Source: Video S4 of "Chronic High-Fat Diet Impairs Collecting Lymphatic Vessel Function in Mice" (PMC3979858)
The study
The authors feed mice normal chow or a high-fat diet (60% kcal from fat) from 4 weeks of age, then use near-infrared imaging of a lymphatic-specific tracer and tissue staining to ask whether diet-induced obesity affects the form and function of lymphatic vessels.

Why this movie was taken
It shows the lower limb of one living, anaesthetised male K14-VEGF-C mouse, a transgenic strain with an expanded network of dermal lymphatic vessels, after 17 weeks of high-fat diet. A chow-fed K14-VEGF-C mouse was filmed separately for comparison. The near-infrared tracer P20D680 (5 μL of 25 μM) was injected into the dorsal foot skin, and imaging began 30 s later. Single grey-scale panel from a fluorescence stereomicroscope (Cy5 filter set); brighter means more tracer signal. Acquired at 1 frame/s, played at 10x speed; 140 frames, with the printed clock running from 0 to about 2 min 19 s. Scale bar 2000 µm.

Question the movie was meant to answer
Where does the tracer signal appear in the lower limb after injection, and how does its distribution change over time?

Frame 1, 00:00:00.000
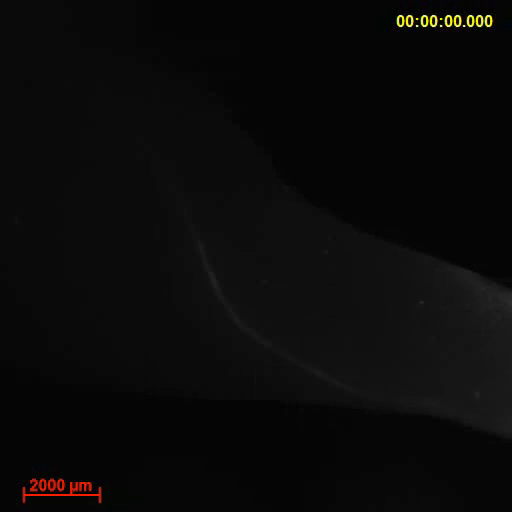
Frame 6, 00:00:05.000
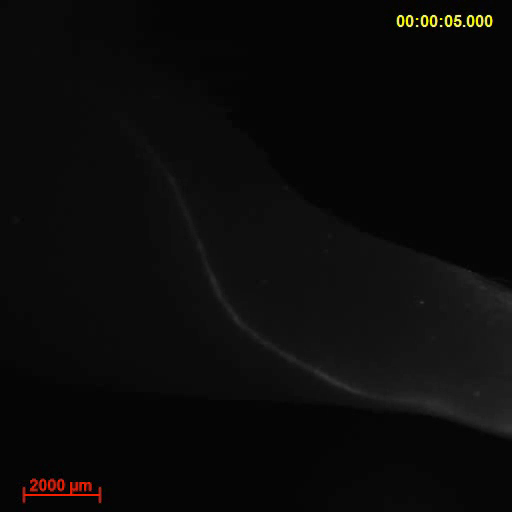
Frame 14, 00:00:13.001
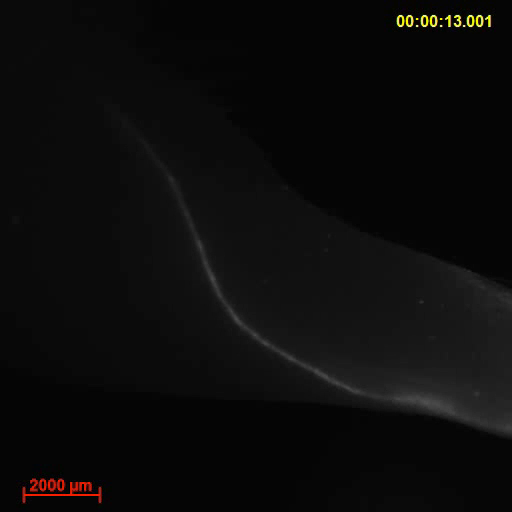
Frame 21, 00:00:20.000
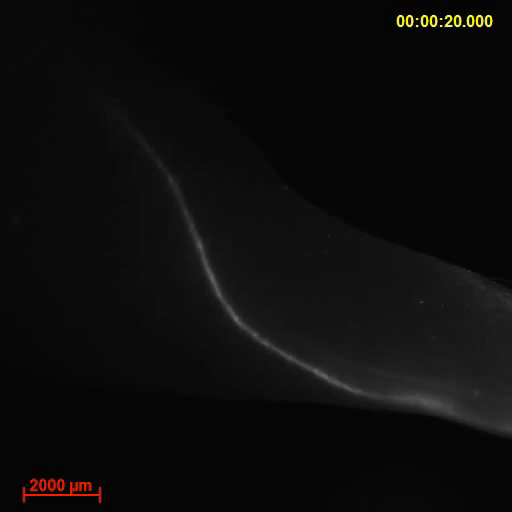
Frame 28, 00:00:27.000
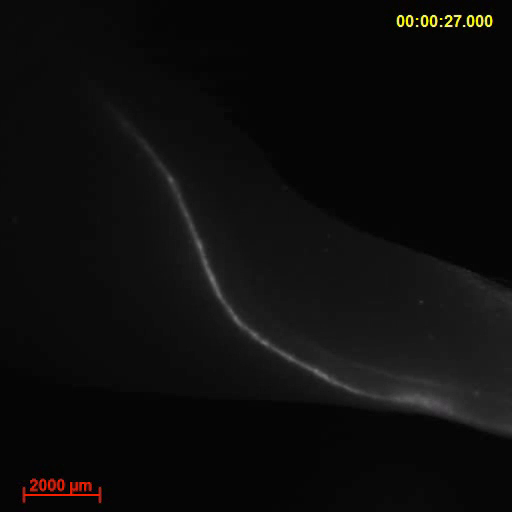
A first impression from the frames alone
No dermal filling despite a strain with an expanded dermal lymphatic network. Seen: tracer stays in two narrow lines for the whole recording, with no meshwork or spreading haze. The background says K14-VEGF-C expands dermal lymphatics, and the chow-fed comparison described in the summary showed branching dermal filling. This result is also notable because weakened collectors would often be expected to promote dermal backflow. Inference: high-fat feeding may alter dermal network density, its connections or uptake, but injection depth or entry directly into pre-collectors could produce the same difference.

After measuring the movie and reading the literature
Obese mouse skin lymphatics stay dark, as published
In this one obese mouse with extra skin lymphatics, no dye-filled skin network is seen in the first few minutes, only two drainage vessels, and the paper itself reports and quantifies this.

What could not be tested comes first. There is one HFD and one chow movie of this strain, the injection site is out of view, the skin was not stained and pressure was not measured. The movies cannot establish diet as the cause, nor any mechanism.

K14-VEGF-C mice carry an overgrown network of lymphatic capillaries in the skin, and tracer injected in the foot creeps through it (Fig S2). In this HFD mouse (1 of 1 movies) no such mesh is seen; in the chow mouse (1 of 1) a bright mesh advances proximally. With collectors masked, 0.00% of HFD skin rises by more than 20 grey levels at the end, against 13% in the control. Adding the control's fill at 5-10% strength is detectable, if display scaling is similar.

Several measurements limit this. The mask hides a third of the distal limb. Skin does brighten smoothly, and early, around frame 30, by more than in the control (4.8 against 2.2 levels). That haze largely follows the collector (r = 0.83-0.92), so I infer scattered light, but a quarter of its variance is unexplained. A blurred heel-side patch brightens and fades; its texture does not differ from real mesh. Its fading favours an out-of-focus collector, but some dermal filling there remains possible. The defensible statement is: no recognisable mesh and no accumulating fill in the visible skin during about 0.5-2.8 minutes after injection.

Longer imaging narrows it again. The paper's HFD example at 15 minutes has a filled distal patch. The effect is less filling, not none.

The paper already holds the finding. The legend of this movie says no dermal spreading was seen; perfused area was 62.1±25.7% in four chow and 8.5±8.0% in four HFD mice, P=0.0286. The area was drawn by hand. The authors also note that backflow was absent despite weak collectors, the reader's second point, and propose raised tissue pressure or lower conductivity as a hypothesis. Drier skin and thicker fat in other strains are indirect support; smaller tail lymphatics were not significant, although the Fig 1 legend reads as if they were. A later study, PMC4726274, found fewer dermal lymphatic capillaries in obese mice, so network loss stays open. Figs 2, 3 and S1 do not address filling.

I put a real diet association at about 70%, with injection differences a possible contributor here: the distal field was also much dimmer than in the control. Nothing is left as new. Stained imaged skin and repeat pressure-controlled injections would address the cause.

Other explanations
1. Injection depth, entry straight into pre-collectors, or less tracer in distal skin. For: the distal edge reads 26-43 levels in S4 against about 60-155 on the plantar side of S3. Against: 4 vs 4 group difference. Sole cause in this animal about 0.2; contributor about 0.4. Needs repeat injections; cannot be run here.
2. Window too short or field too proximal. For: filling grows over 5-15 min in S2 and is present in Fig 4E. Against: S3 fills in the same window. Contributor to the literal 'none' about 0.6; does not explain the diet difference.
3. Some early dermal filling is present in the blurred distal patch. For: it lies distally on the plantar side, as does the filled patch of Fig 4E, and texture cannot rule it out. Against: it fades by half while S3 mesh accumulates. About 0.2.
4. Display scaling or compression hides a faint mesh: about 0.05-0.1; spike-in argues against, unknown scaling for.
5. Transgenic network sparse or regressed in this animal: about 0.1; skin not stained.
6. Thick fat hiding vessels: about 0.03; dermal vessels lie above the fat and deeper collectors are seen.

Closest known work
PMC3979858 (source, opened, read): same movie, same observation, group statistics, and the absence of backflow. Nothing is left as new.
PMC4726274 (opened, passages read): obese mice have a 1.9-fold lower density of dermal and subcutaneous LYVE-1 capillary lymphatics; differs in strain and does not measure spread in an expanded network.
PMC4980670 (opened, passages read): metabolic phenotype of K14-VEGF-C mice on chow and HFD; no dermal tracer spread in the passages read.
PMC7242657, PMC8931217 (search abstracts only, not opened): obesity and lymphatic dysfunction, context.

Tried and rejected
Hidden faint mesh: not found at high gain, by DoG or against the spike-in. Haze as dermal filling: disfavoured, as it largely follows collector brightness, but 26% of its variance is unexplained. Texture test on the distal patch: did not discriminate, so not used as support. Unmasked whole-limb area: misleading, because S4's own collectors and glow gave a larger rise than S3 at t=30 (19,493 vs 3,497 px >10); replaced by the masked measure. Even masked, S4 rose more than S3 early (mean 4.8 vs 2.2 at frame 30); the order reverses by frame 60. S1 and S2 as controls: wrong strain and field.

